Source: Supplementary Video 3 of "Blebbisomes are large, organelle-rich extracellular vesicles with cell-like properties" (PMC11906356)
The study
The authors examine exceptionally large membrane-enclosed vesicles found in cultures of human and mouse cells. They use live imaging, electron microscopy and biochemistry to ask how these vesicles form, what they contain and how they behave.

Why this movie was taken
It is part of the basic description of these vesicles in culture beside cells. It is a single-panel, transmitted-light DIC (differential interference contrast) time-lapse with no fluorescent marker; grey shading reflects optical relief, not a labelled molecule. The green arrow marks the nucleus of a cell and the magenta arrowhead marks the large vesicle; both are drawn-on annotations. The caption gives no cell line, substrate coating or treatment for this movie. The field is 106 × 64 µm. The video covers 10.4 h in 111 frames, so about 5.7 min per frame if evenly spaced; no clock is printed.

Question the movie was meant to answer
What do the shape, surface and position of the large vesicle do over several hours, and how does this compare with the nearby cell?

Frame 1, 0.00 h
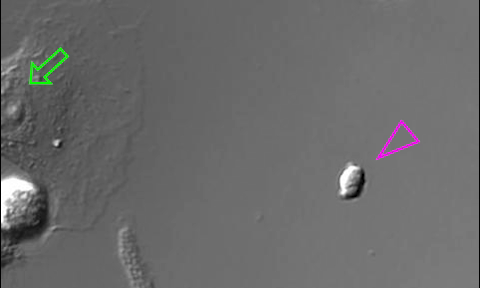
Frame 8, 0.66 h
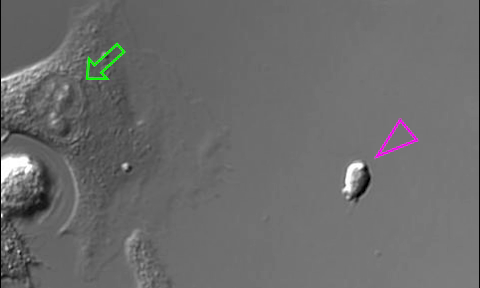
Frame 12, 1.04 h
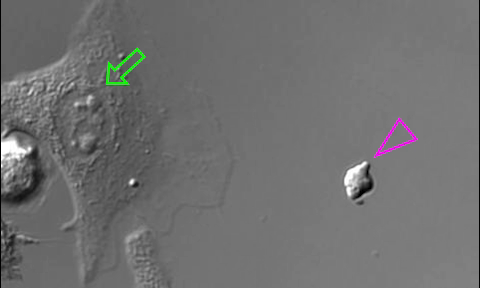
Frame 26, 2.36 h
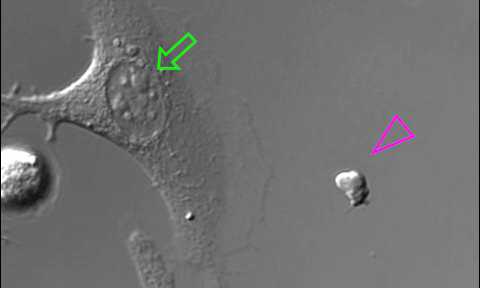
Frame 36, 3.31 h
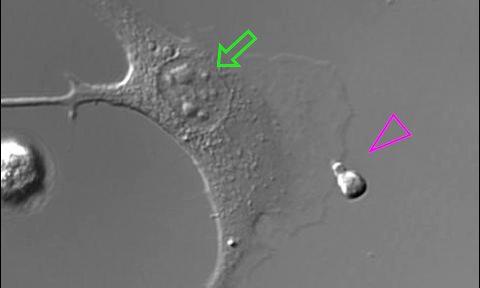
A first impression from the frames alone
A small detached body keeps remodelling its surface for 10 h without travelling. Seen: the vesicle (about 6 by 8 µm) keeps changing among oval, lobed, knobbly, teardrop, spindle and angular forms. It strays only a few µm, while the neighbouring cell travels tens of µm, reverses and leaves. Reshaping continues before first contact and more than two hours after the last link breaks, with no steady shrinkage or fading. Established: blebbing and cortical contraction in cells need actomyosin and ATP. Inference: the vesicle probably keeps an intact membrane and an energy supply, so surface activity is uncoupled from locomotion. DIC shows no molecules, and 5.7 min sampling cannot follow single blebs.

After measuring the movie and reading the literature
A detached cell fragment keeps blebbing in place
One piece shed by a cell keeps changing shape for ten hours and hardly moves by itself, which the source paper already reports for shape, while another such piece in the same paper's movies creeps about 16 µm, so staying still is not a rule.

First, what could not be tested: the movie has no molecular marker, so energy supply and actomyosin in this vesicle are inferred. One measurement also went against a broad reading, because another blebbisome in the paper does travel.

The marked body is a blebbisome, a large vesicle left behind by a migrating cell. The reader described it correctly. When no cell touches it, it passes through oval, budded, spindle and teardrop forms. With translation and in-plane rotation removed, consecutive outlines still differ by 12-15% of their joint area. Area stays near 50 µm² and contrast does not fade.

Controls from the same paper show what this means. In Video 7, matched for pixel size and crop, image change over half an hour falls from 0.41 to 0.07 when 1 of 1 raptinal-treated vesicle loses its membrane, and stays at 0.35-0.39 in 1 of 1 DMSO vesicle. Three of three migrasomes in Video 13 score 0.04-0.10, against 0.32 for the blebbisome beside them. The present vesicle scores 0.26 early and 0.14 late: above the dead vesicle, but clearly quieter late. Remodelling of this kind goes with living, intact vesicles in the few cases available.

It barely moves by itself. Specks show 1.5 µm of stage drift, and the net shift against a speck is about 0.5 µm if that speck is the same one after the cell's passage. It is displaced by several µm around the cell's visit, when a tether is seen. Yet this is not general. Vesicles in Videos 2 and 13 moved less than 1 µm but were filmed for only 15 and 75 min, while the vesicle in Video 5 field 2 crept 16.6 µm, stretching from 10 to 23 µm as it went. Surface activity and travel can therefore go together, and "uncoupled from locomotion" is not supported beyond this one vesicle.

The source paper already reports the essentials: it cites Videos 1-3 for constant blebbing, gives 72-96 h of blebbing, and links it to polarised mitochondria. SEM, actin and myosin IIA images fit. I found no inhibitor or ATP test on released vesicles and no displacement plot where I looked. Blebbing without migration is also known for cut Dictyostelium fragments.

Commitment: an ordinary blebbisome (92%). Real, well seen, already published; interest is low. Tracking many isolated blebbisomes for hours, by cell type and coating, would show how often they stay or travel.

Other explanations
1. Rigid irregular body rocking. For: DIC is a projection and out-of-plane tilt is not excluded. Against: residual change after in-plane rotation, and separate buds and spikes come and go. Probability 0.03.
2. Drift, focus or outline artefact. For: specks drift about 1.5 µm. Against: specks keep their form (correlation mostly 0.85-0.95 in frames 1-24 and 81-111) while the vesicle changes, and 3 of 3 migrasomes give low change in the same measure. Drift affects position only. Probability 0.01.
3. Apoptotic or slowly failing fragment. For: blebbing, and a late fall in activity. Against: no loss of area or contrast over 10 h, unlike the killed vesicle. Probability 0.03.
4. Reshaping caused only by the neighbouring cell. For: tether and displacement in frames 58-72. Against: reshaping before contact and after frame 87. Probability 0.01.

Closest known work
Nearest: PMC11906356 (source, opened): same movie, same claim of long-lived blebbing with an energy supply. Left over: only numbers for this vesicle's reshaping and near-zero net travel.
PMC12540046 (opened): commentary repeating motile, autonomous blebbing; no displacement data seen.
PMC4552846 (opened): cut anucleate Dictyostelium fragments bleb through myosin II, and it cites Swanson and Taylor for fragments that bleb but do not migrate. Same blebbing without travel; differs in organism, microsurgery and minutes-long scoring.
PMC7500557 (opened): enucleated fibroblasts keep their mechanics and, by its citations, migrate; whole cytoplasts, not shed vesicles.

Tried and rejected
Outline IoU on Video 7 failed to separate live from dead: about 70% of frames are duplicates and the dead body is faint. Replaced by de-duplicated (49 unique frames), rescaled, rotation-corrected image change, which does separate them.
Outline tracking rejected for frames 43-57 and 79-86.
"Stays in place" as a general trait: rejected by Video 5 field 2. Speck stability in that field was judged by eye only, and segmentation area there rises from 69 to 119 µm² as it spreads.
Late decline in activity: recorded, not claimed; one vesicle, with cell contact and a passing cell in between.
The whole-script run in a check stopped on memory before Video 5; a check completed that part.

